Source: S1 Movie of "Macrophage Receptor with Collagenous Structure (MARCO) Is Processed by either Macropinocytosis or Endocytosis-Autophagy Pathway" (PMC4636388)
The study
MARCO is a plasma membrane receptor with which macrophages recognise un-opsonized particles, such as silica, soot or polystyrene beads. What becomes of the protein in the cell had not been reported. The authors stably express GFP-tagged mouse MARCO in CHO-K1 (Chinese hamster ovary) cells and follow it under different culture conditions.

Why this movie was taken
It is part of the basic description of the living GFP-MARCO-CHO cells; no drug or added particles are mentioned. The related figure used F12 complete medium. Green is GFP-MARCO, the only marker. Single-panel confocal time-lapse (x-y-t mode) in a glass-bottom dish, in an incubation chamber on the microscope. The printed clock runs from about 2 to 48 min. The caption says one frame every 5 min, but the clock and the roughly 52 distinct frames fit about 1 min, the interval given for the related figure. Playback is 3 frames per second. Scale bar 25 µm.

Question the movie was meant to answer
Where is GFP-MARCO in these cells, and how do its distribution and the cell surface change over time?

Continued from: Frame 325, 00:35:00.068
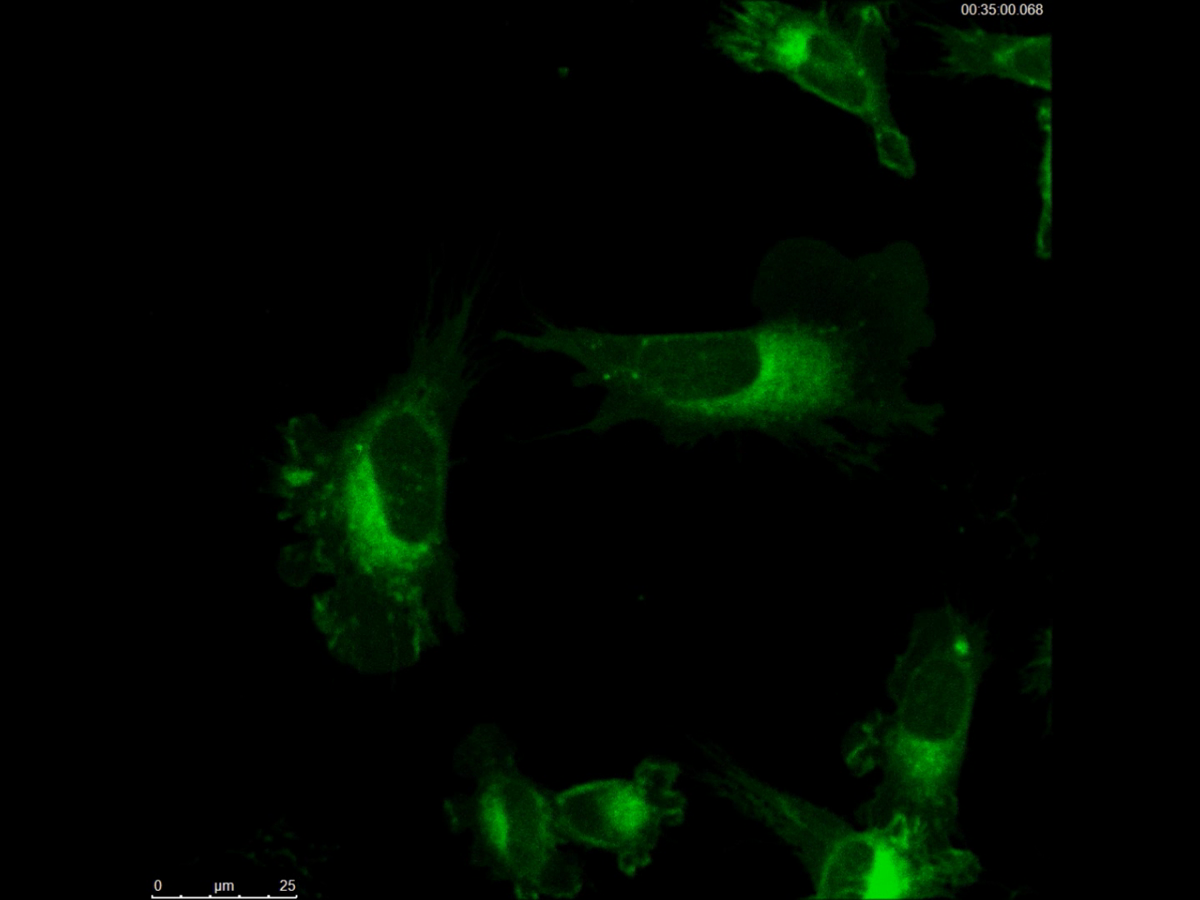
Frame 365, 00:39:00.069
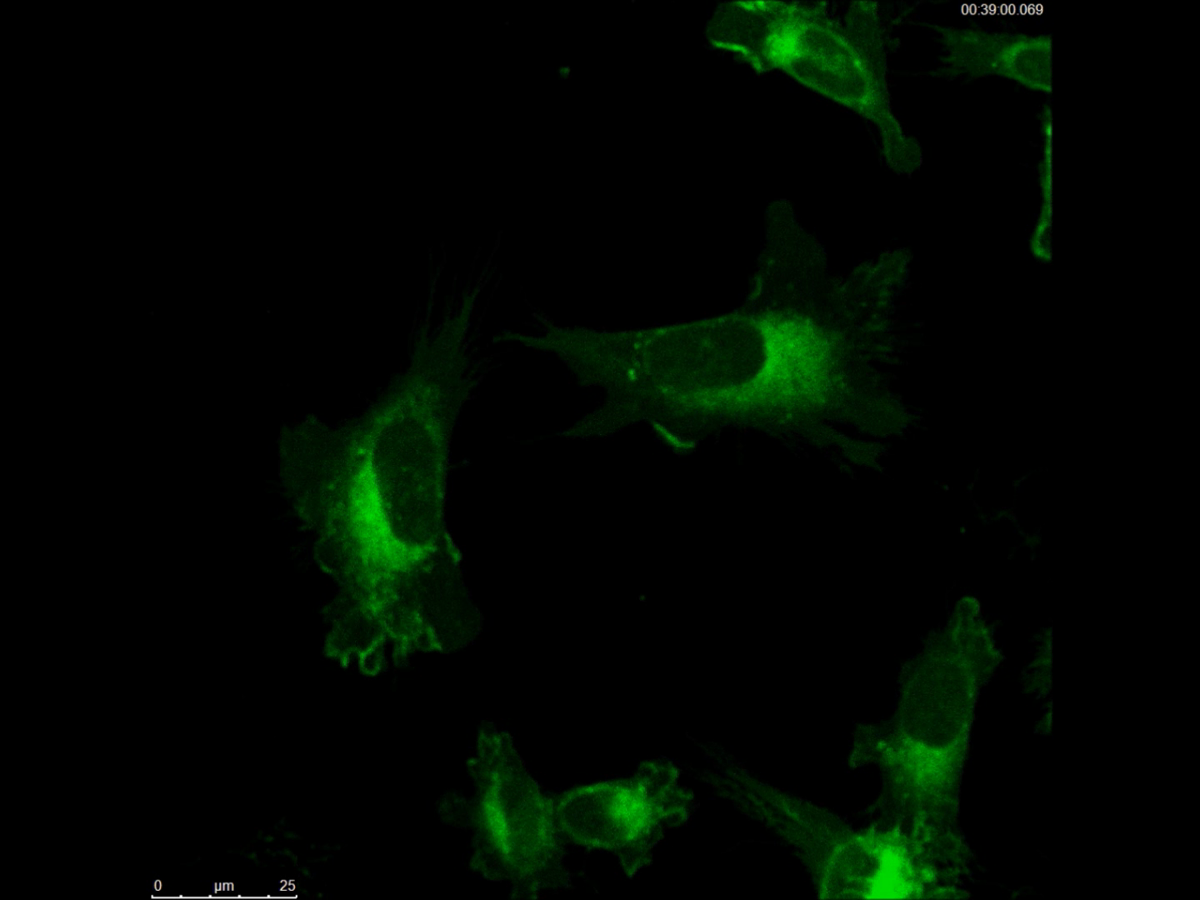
The central cell's broad front breaks up, so the polarity building since about 26 min has not become sustained migration. One lobe's rim brightens at 37 min and a side margin curls up at 38 min, leaving by 39 min a narrow tongue reaching about 6 µm farther out. The other lobe withdraws to a ribbed edge, probably as adhesions or retraction fibres hold while the sheet between them retreats. The rear tip stays anchored, and a new sheet on the lower flank curls into a bright ruffle. Inside, the juxtanuclear GFP-MARCO pool swings about 3 µm toward the tongue and the nucleus tilts with it, so the cell interior reorients even as the front fails.

The lower-right cell's compact body is gone by 36 min while its lobe keeps spreading, then folds. Such a rapid loss fits unfolding or leaving focus as well as uptake, and gives no support for a lasting macropinosome.

The left cell's ribbed end crumples into loops as smooth sheets open on both flanks, and the upper cell's spiky end refills into a rimmed sheet. Protrusion therefore keeps relocating.

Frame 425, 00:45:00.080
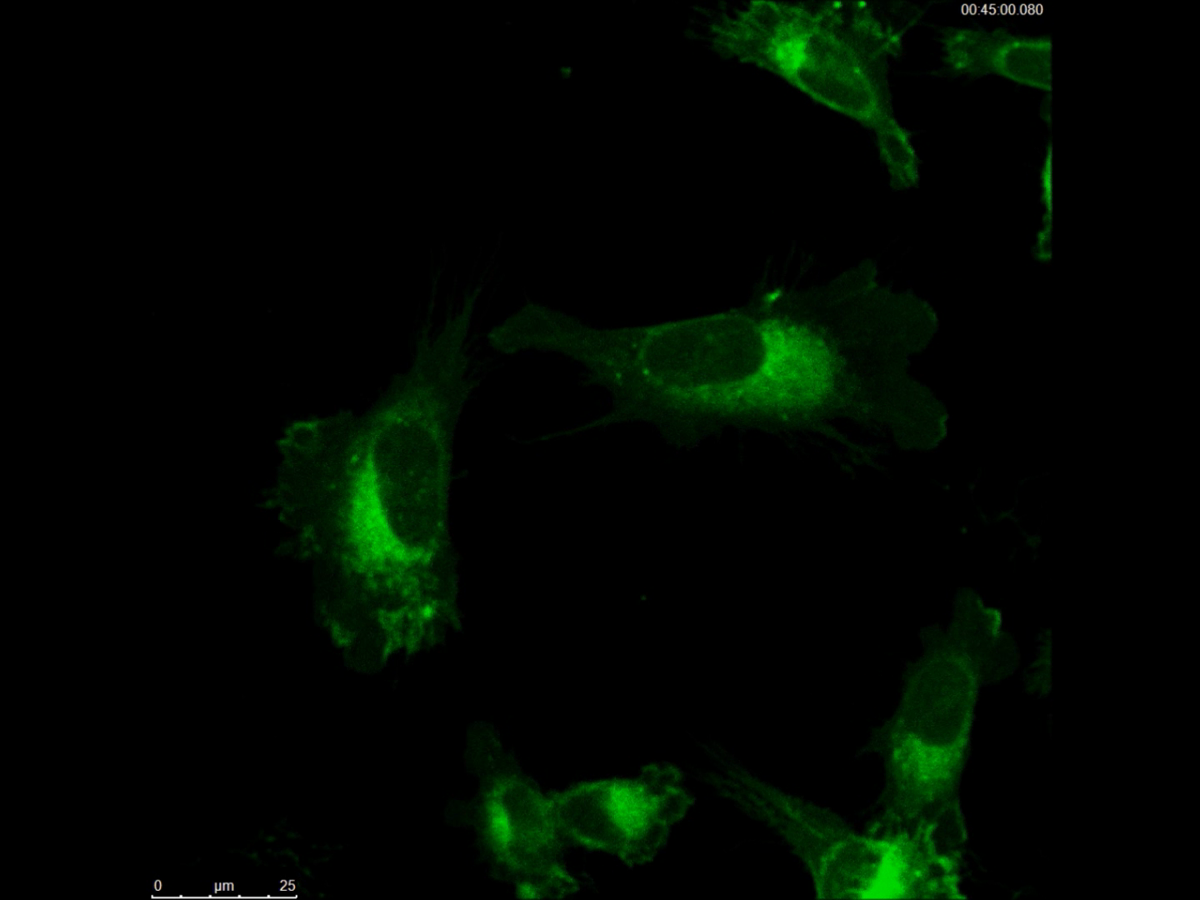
The central cell re-forms its broad front within minutes, so the breakup was a pause. Its side tongue thins, then collapses about 15 µm by 43 min, leaving retraction fibres and a compact GFP-MARCO-bright spot, probably bunched membrane. Meanwhile a smooth lamellipodium opens at the ribbed end by 42 min, ending about 5 µm farther out as two lobes. One front collapsing as another spreads may reflect competition for actin regulators, membrane or tension. The nucleus stays put and the opposite tip flares into a paddle, so calling that tip an anchored rear was too simple: the cell protrudes from both ends without net migration.

The left cell's flank sheets follow the same cycle out of step: one is crumpled by 40 min, while the other spreads until about 42 min, then brightens and folds. At its ruffling end, an oval fold at 43 min breaks into lumps, with no traceable uptake.

The juxtanuclear pools persist, suggesting that GFP-MARCO distribution here mainly follows surface remodelling.

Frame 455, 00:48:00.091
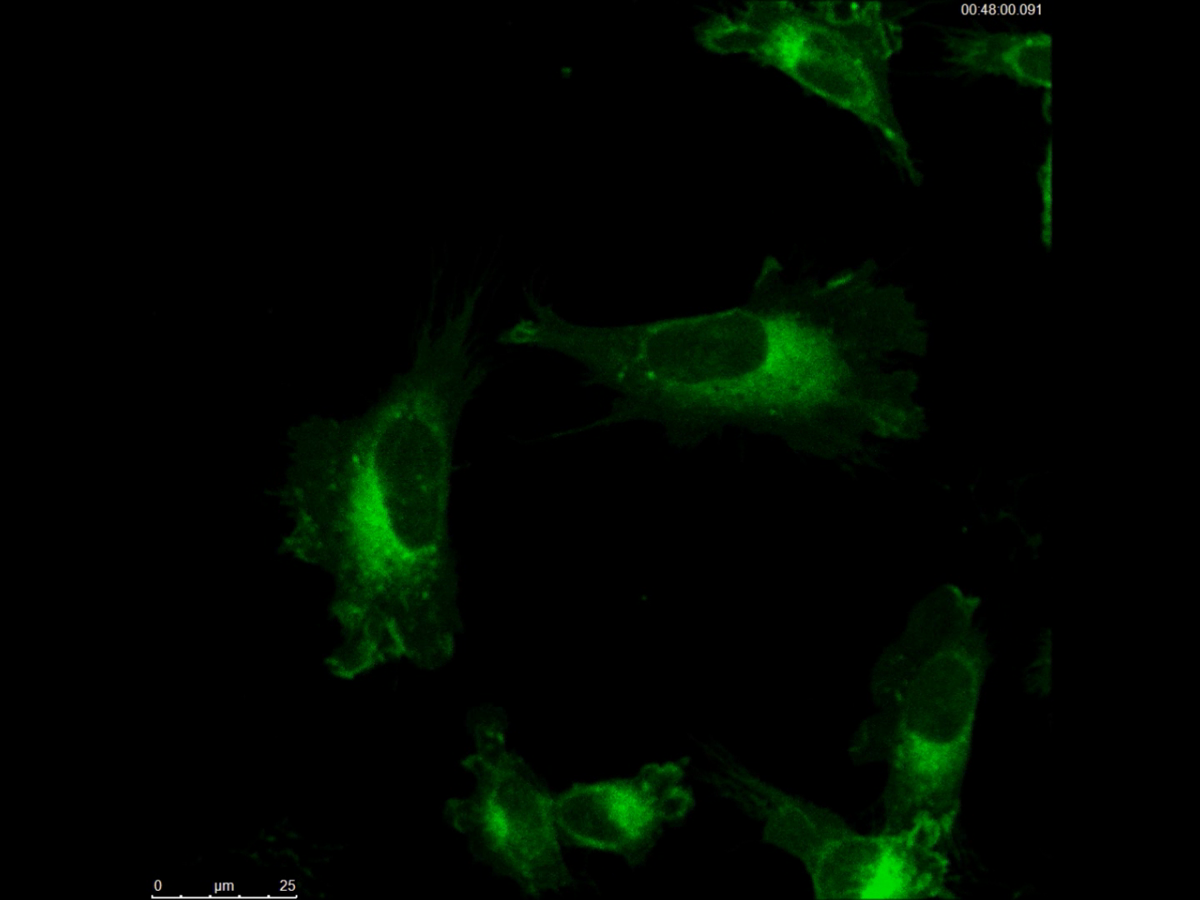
The cells are still turning over their edges, but the central and left ones are flatter and wider than at the start. The central cell's two lobes brighten at their rims by 46 min, then withdraw about 2 to 3 µm to a serrated edge, so the preceding note's "pause" is better called another turn of an oscillation. Its opposite paddle curls into a small loop and narrows. The bright spot left by the collapsed tongue disappears as a sheet refills that side, consistent with bunched membrane unfolding.

The left cell spreads a smooth sheet at its ruffling end at 46 min, where radial folds converge on a compact bright spot. The spot lies about 4 µm from one seen at 45 min, mostly sideways, so they may not be the same, and by 47 min it has broken up or faded. Uptake again remains unproven. The lower-right cell withdraws its sheet on one flank and opens another opposite.

Since 2 min the central cell's footprint has grown by nearly half and the left cell's by about a fifth, while each cell's whole signal has stayed within about 5%. The central pool is about 30% dimmer, and that cell's nucleus and pool lie 5 to 6 µm nearer the fan, although the far tip has not followed. GFP-MARCO is thus spread over a wider, flatter cell, with no large net gain or loss visible. Whether MARCO drives that activity needs untransfected controls.

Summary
GFP-MARCO occupies two places in these CHO cells: a juxtanuclear pool, probably Golgi, ER and endosomes, and the plasma membrane. From general knowledge, secretion and endocytosis connect them, but no such transfer was followed here. The cell edge remodels within minutes, probably through branched actin. Lamellipodia spread as thin, dim sheets, then curl into bright ruffles, crumple or withdraw to ribs, and new sheets open nearby. In the central and left cells this turnover quickens about threefold between the first 7 min and 15–24 min.

The central and left cells also spread: from 2 to 48 min their footprints grow by about 45% and 20%, while each cell's whole signal stays nearly constant. The central pool loosens and dims by about 30%, mostly between 15 and 35 min, and the left one by about 10%. Flattening probably explains this; some receptor moving outward is possible.

The central cell's ribbed fan becomes a broad lamellipodium by 28 min, breaks up by 39 min, re-forms by 45 min and partly withdraws by 48 min. Its nucleus and pool advance 5–6 µm, mostly between 24 and 38 min, while the opposite tip stays in place. Rings resembling circular ruffles form at 12 and 32–34 min, without proven uptake.

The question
The movie answers this partly. Location is clear: every well-viewed frame from 2 to 48 min shows a juxtanuclear pool plus surface membrane, including ribs, sheets and folds. Surface change is also clear, as comparing 2, 19, 28, 39 and 48 min shows repeated protrusion, ruffling and retraction. GFP-MARCO follows that surface. Bright folds beside dim sheets (28 and 39 min) fit stacked membrane: when the lower-right ring compacts at 34 min its peak rises about threefold, yet the signal of that region as a whole does not. As the central cell's outer membrane widens it also dims, as if existing receptor were spread thinner.

The movie does not identify the internal compartments or show delivery, endocytosis or degradation, because there is one marker, one optical plane and one frame a minute. According to the caption of the study's other movie, of cells treated with ammonium carbonate, puncta travel at about 2 µm/s, so a carrier could cross a cell between frames. It cannot show whether MARCO causes ruffling. Long dendritic and lamellipodia-like shapes are reported in MARCO-transfected cells [PMC7733512], but untransfected cells are absent here.

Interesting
1. The central cell's nucleus and pool move toward the fan while its front ends only about 3 µm farther out. This could be nuclear repositioning before migration. The shift is fairly certain, its purpose is not. Longer imaging with nuclear, Golgi and microtubule markers, with and without myosin II inhibition, would test it.

2. Faint GFP-positive strands and beads, some branched with swellings where they meet, lie on the glass away from cell bodies and stay nearly unchanged from 2 to 48 min. They could be membrane left by earlier migration. The swellings recall migrasomes, which arise at tips and junctions of retraction fibres [PMC11473597]. Confidence is moderate for left-behind membrane and low for migrasomes; thin processes of unseen cells are possible. A membrane dye, tetraspanin-4 labelling and longer tracking would distinguish these.

3. Ring-like ruffles close without added particles, most clearly in the lower-right cell at 32–34 min. They might feed constitutive macropinocytosis of MARCO. The rings are fairly certain, uptake is doubtful because the compact body is gone by 36 min; in macrophages lacking PI3-kinase activity, ruffles that seem to close can likewise fall back into the surface [PMC8355319]. Fluorescent dextran, fast z-stacks, the macropinocytosis inhibitor EIPA and untransfected cells would test it.

